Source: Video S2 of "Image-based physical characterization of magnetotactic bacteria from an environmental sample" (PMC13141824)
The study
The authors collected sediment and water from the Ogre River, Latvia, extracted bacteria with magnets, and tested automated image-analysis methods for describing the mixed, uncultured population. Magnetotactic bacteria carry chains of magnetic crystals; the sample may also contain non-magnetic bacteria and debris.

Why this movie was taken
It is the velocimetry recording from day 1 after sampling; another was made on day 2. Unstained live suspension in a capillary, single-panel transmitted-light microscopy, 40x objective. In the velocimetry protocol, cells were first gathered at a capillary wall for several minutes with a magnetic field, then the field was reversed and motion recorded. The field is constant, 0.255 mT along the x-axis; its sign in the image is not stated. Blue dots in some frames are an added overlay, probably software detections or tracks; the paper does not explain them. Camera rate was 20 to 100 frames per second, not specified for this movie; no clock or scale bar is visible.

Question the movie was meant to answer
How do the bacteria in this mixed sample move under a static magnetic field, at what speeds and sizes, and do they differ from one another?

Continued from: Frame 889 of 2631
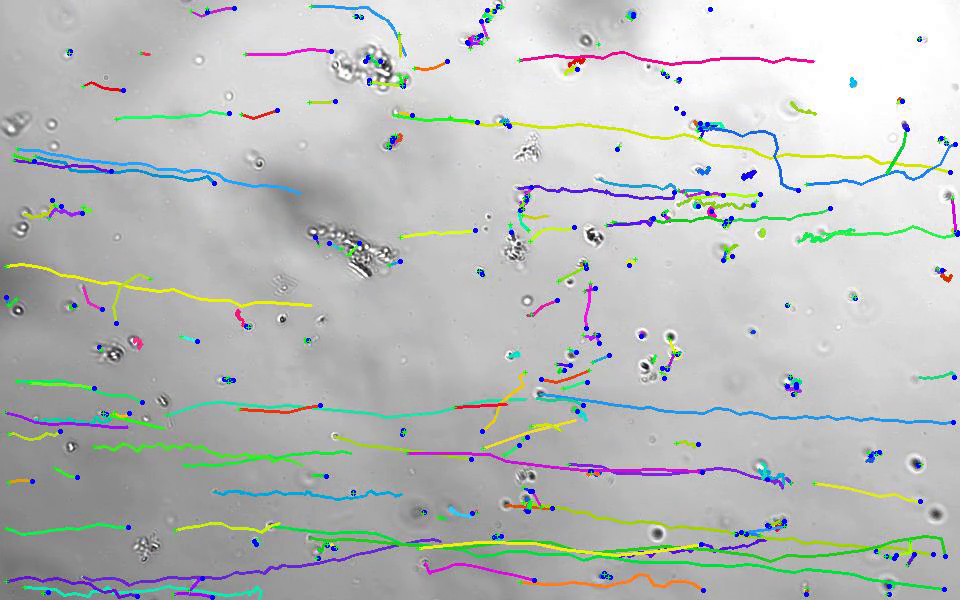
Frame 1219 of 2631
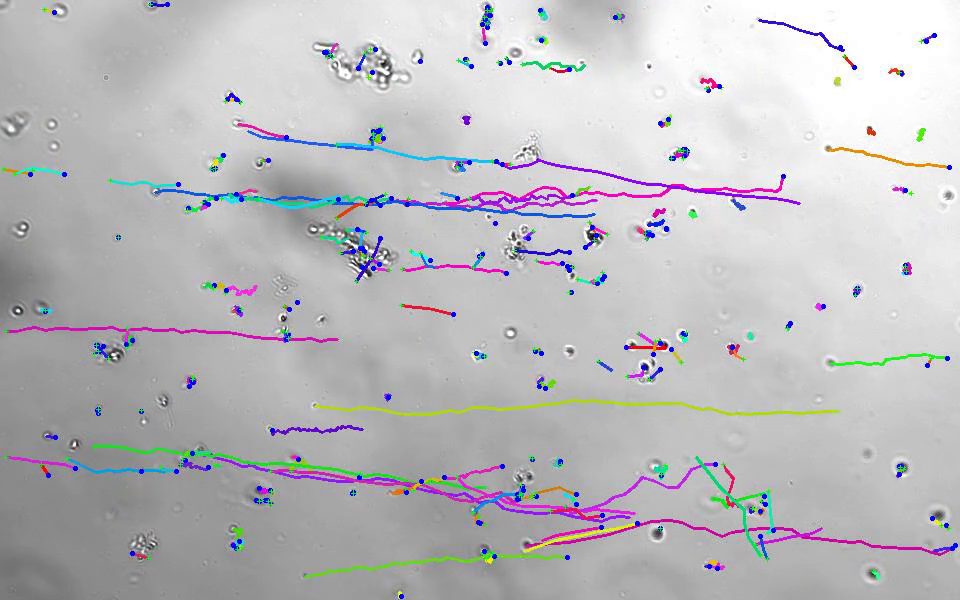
The magnetotactic cells still swim one way along the field, and the difference between fast and slow swimmers proves long-lasting. A tightly zigzagging cell gains only about a tenth of the field per equal step through successive views, while a nearly straight neighbour in the next lane covers about 60% in one such step, and a third axial cell covers roughly 40%. Because the slow cell wobbles just as it did before, this looks like a stable property, probably weak thrust, an ill-aligned magnetosome chain or energy spent on off-axis motion, rather than a passing disturbance.

Traffic thins markedly, then returns in closely spaced bundles whose lanes shift over time, so no fixed channel guides them; groups probably arrive together, though some doubled tracks may be one cell. Two bundles tilt slightly from the axis while other cells tilt oppositely, arguing against a rotated field. Another path, probably one relabelled cell, skirts a small clump and continues, so contact need not cause capture.

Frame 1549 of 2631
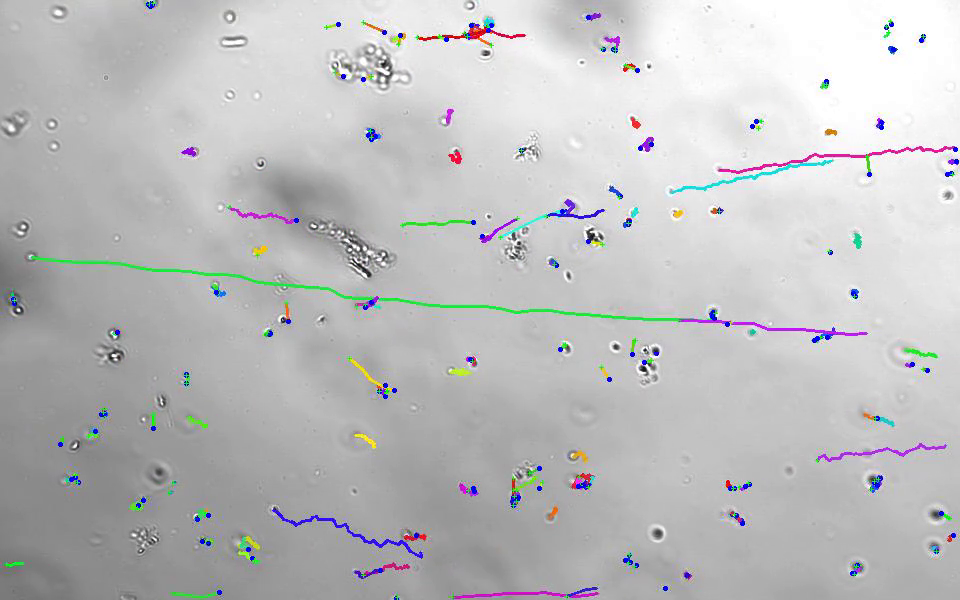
The stream of magnetotactic cells has become sparse. Moderate axial traffic persists through most of the interval, already about a third of its peak, then falls to a handful of long tracks, with few in the formerly dense lower lanes. The reservoir gathered at the wall may be running down, though earlier gaps refilled.

Those remaining still swim the same way, but the mix has slowed: the typical long-tracked cell now gains about 0.6% of the field width per frame, against 0.8 to 1.1% before. Fast cells have therefore thinned more than slow ones, as expected if quicker swimmers tend to arrive first, although tiring or lower oxygen could also slow cells. Strong propulsion has not vanished: one haloed round cell covers about two-thirds of the field on a smooth path, while a jagged, slanting swimmer manages far less.

Earlier, one swimmer cuts steeply across a lower lane before bending back toward the axis, again consistent with magnetic torque.

A rod-shaped body beside the upper clump, about two and a half times a typical cell's length, creeps about a tenth of the field with the traffic. High drag, gliding or slow local flow could explain this; fixed clumps may simply be stuck, so they exclude flow less firmly than I suggested.

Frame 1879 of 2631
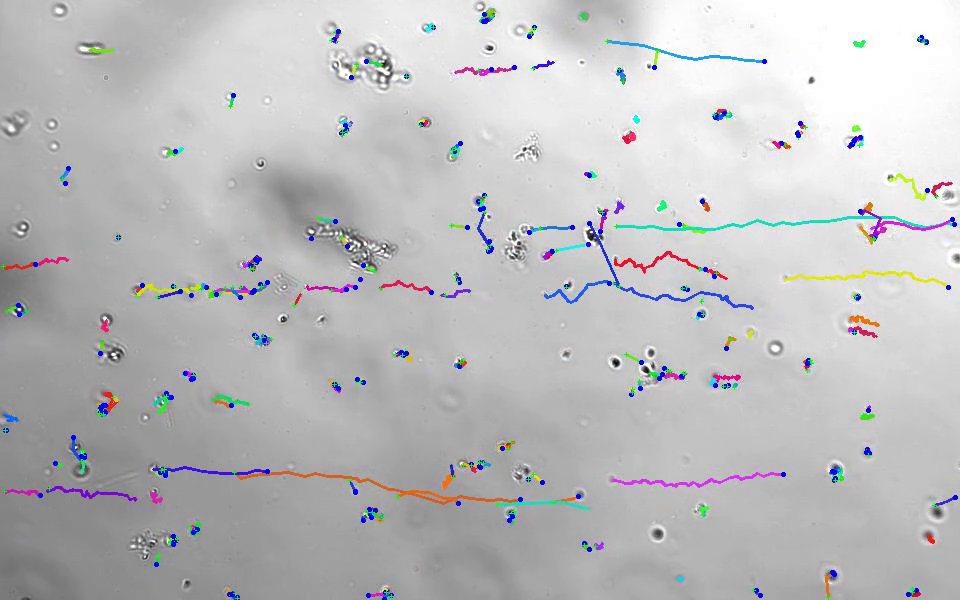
The slow creep of the rod-shaped body is not unique, so weak local flow now looks more likely. The rod advances steadily with the traffic, gaining about 15% of the field, while a blurred round body and a faint elongated one near the lower margin creep the same way, by roughly half that distance or less. Neighbouring bodies that stay put are probably stuck to the glass. Depth-dependent drift fits, though weakly motile magnetic cells could look similar. Either way, the rod gains only about 0.045% of the field width per frame, some twenty times less than the strongest swimmers, so drift this slow cannot replace flagellar propulsion.

Magnetotactic traffic continues one way at only about an eighth of its peak. A modest recovery toward the end, with jagged swimmers prominent in the middle lane, shows that cells still arrive but does not undo the decline, so a draining wall reservoir remains likely. The typical pace has also slipped further, to about half its early value. Two swimmers in succession apparently pass a small fixed cluster without arrest, their tracks resuming beyond it; they may simply swim at another depth.

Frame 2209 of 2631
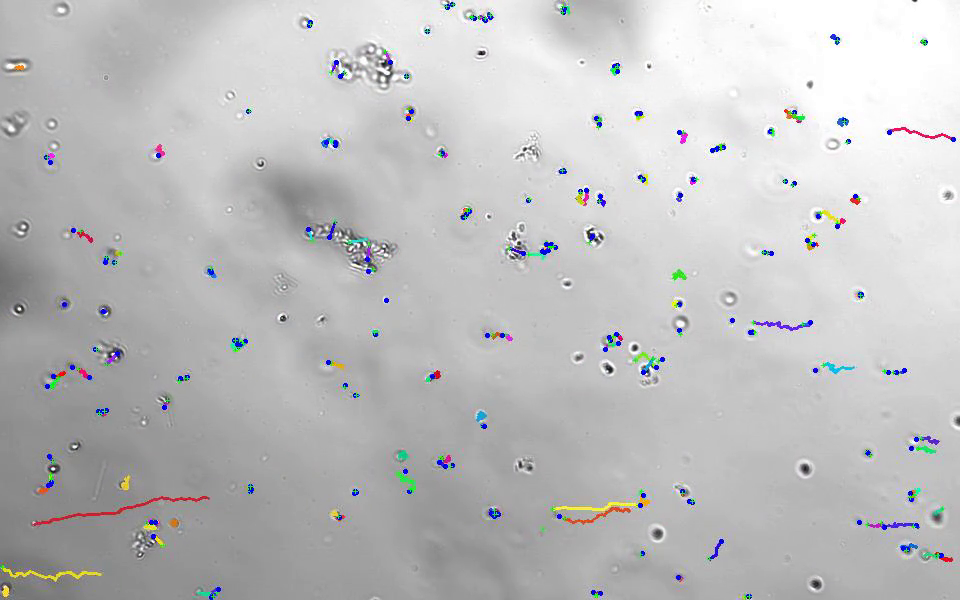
The magnetotactic stream swells once more along the lower lanes, then falls to its sparsest level so far and stays low into the current frame. The cells still swim one way. Before the drop, one gently slanting swimmer crosses about three-quarters of the field at 1.9% of its width per frame, as fast as most quick cells seen at peak traffic; afterwards most visible swimmers leave only short, jagged tracks, the longest now spanning under a fifth. Depletion of the wall-gathered reservoir again looks likely, although cells leaving the focal plane could add to it. A race with the quickest cells arriving first explains the general slowing, but not a fast swimmer this late; cells probably also left the wall at different times or from different distances.

The creeping rod-shaped body travels with the traffic early on, then stops near the field's edge and holds its place through the last half of the interval. Adhesion to the glass would explain this arrest, as would slowing of the local flow or loss of weak propulsion, so the drift I favoured earlier remains unproven.

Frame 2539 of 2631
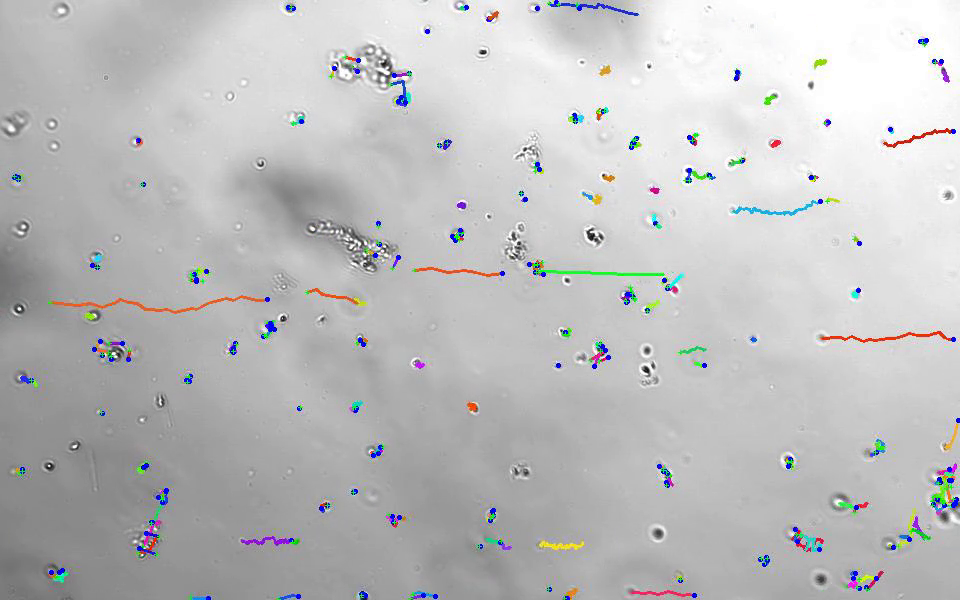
The magnetotactic stream revives soon after its low point, with several cells crossing about half the field in the lower lanes, then continues in small groups. This is a weak revival, about a tenth of peak traffic, so the wall reservoir looks largely spent though not empty. Traffic still runs one way, and a straight swimmer and several wobbling ones share the middle lane now. In the lower part of the field, a tight zigzagger gains only about 5% of the field per equal step, roughly a tenth of the quickest cells' pace, so alignment alone does not ensure fast progress.

A dense tangle of detections appears at a corner of the entry side, where several large round bodies change places between views near another that hardly moves. It probably marks a loose, moving aggregate or larger organism, with the crisscrossing links being tracking errors rather than directed swimming. It later shrinks toward the edge.

The rod-shaped body that had stopped near the exit is gone, so its arrest was probably temporary, consistent with reversible adhesion, though it may have left focus.

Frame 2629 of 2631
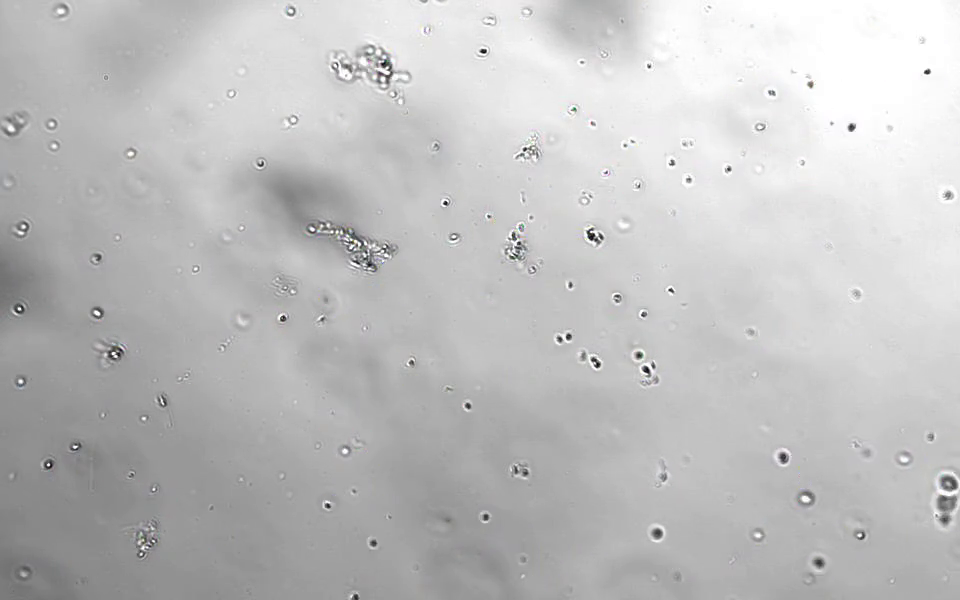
The magnetotactic cells keep swimming one way along the field to the end of tracking, with no clear reversal, but traffic stays at about a tenth of its peak, so the stream is lastingly depleted. Individual pace is strikingly constant. A middle-lane swimmer and another at the lower margin each gain about a tenth of the field per equal step, two jagged upper swimmers about 3 to 4%, and a tight zigzagger only 1 to 2%. This roughly sixfold spread among cells on the same axis strengthens the case for built-in differences in thrust, drag and off-axis body motion, and even the quickest of these is slower than many early swimmers.

The middle-lane swimmer passes a group of stationary bodies without losing pace, though its track is relabelled twice; it may pass at another depth. A steep, straight track near the upstream edge could be one more oblique swimmer or a mislink.

The entry-corner tangle shrinks around a stacked row of large round bodies that now barely moves, so the aggregate has apparently settled or its mobile members have left. With the overlay now absent, appearance alone cannot separate magnetic cells from the rest.

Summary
Magnetotactic cells turn like compass needles because their magnetosome chains feel torque; in a uniform field their flagella must provide the travel. From the first frames many cells run along the field axis, all one way, with no clear reversal before tracking ends. This fits polar swimming, though gathering cells at the wall probably enriched one polarity. Several cells steer back onto the axis after being deflected (445–529, 889), as magnetic torque would produce, although glass could also guide them. A minority cross obliquely, and one loops (889). Traffic roughly doubles near frame 300, stays heavy to about 649, then declines to about a tenth of its peak by the end, with only modest revivals (1879, 2539). The typical pace also falls, from about 0.8–1.1% of the field width per frame to about 0.6% after 1219, so quick cells dwindled more than slow ones. A string of joined bodies swims with the stream at an ordinary pace (529). Many compact bodies only jiggle and clumps stay fixed. A rod creeps and then stops (1549–2209), far too slowly for drift to explain the swimmers.

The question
The movie answers this partly. It clearly shows most motile cells swimming one way along the field axis, with large, lasting differences in pace. Linked swimmers range from about 0.2% to 2.6% of the field width per frame, about tenfold; axial cells near the end span about sixfold. Path shapes differ too: straight, winding, zigzag, oblique and looping. Absolute speeds cannot be given without frame rate and scale, and broken links may undercount the fastest cells. Sizes are only relative, because defocus changes apparent size: most bodies are compact, the joined string and a constricted body are about twice as long, and the creeping rod about two and a half times. Magnetic identity is inferred from alignment, without a zero-field or reversed-field comparison.

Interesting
First, oblique swimmers (331, 445, 487, 613) and a looping one (889) keep moving while disobeying the field. They may be non-magnetic or weakly magnetic cells, or magnetic cells steered by glass; wall contact turned magnetotactic cells against a 0.5 mT field elsewhere (PMC9365388). I am moderately sure they are real swimmers, but unsure of the cause. Reversing the field while imaging different depths, then examining magnetosomes in recovered cells by electron microscopy, would test this.

Second, slow zigzaggers keep their gait across successive views (1219, 2539, 2629). A misaligned chain, weak thrust or a broad helix could be responsible. I am fairly sure the gait is stable, but not why. High-speed three-dimensional tracking across field strengths, with flagellar staining, could separate these.

Third, the stream thins and slows together, as a race from the wall would produce, yet a very quick swimmer still arrives in the interval to 2209. Cells may also leave the wall at different times, or tire. I am confident of the decline but not of its cause, because the source is unseen. Imaging the wall itself during field reversal, at several holding times, would test it.

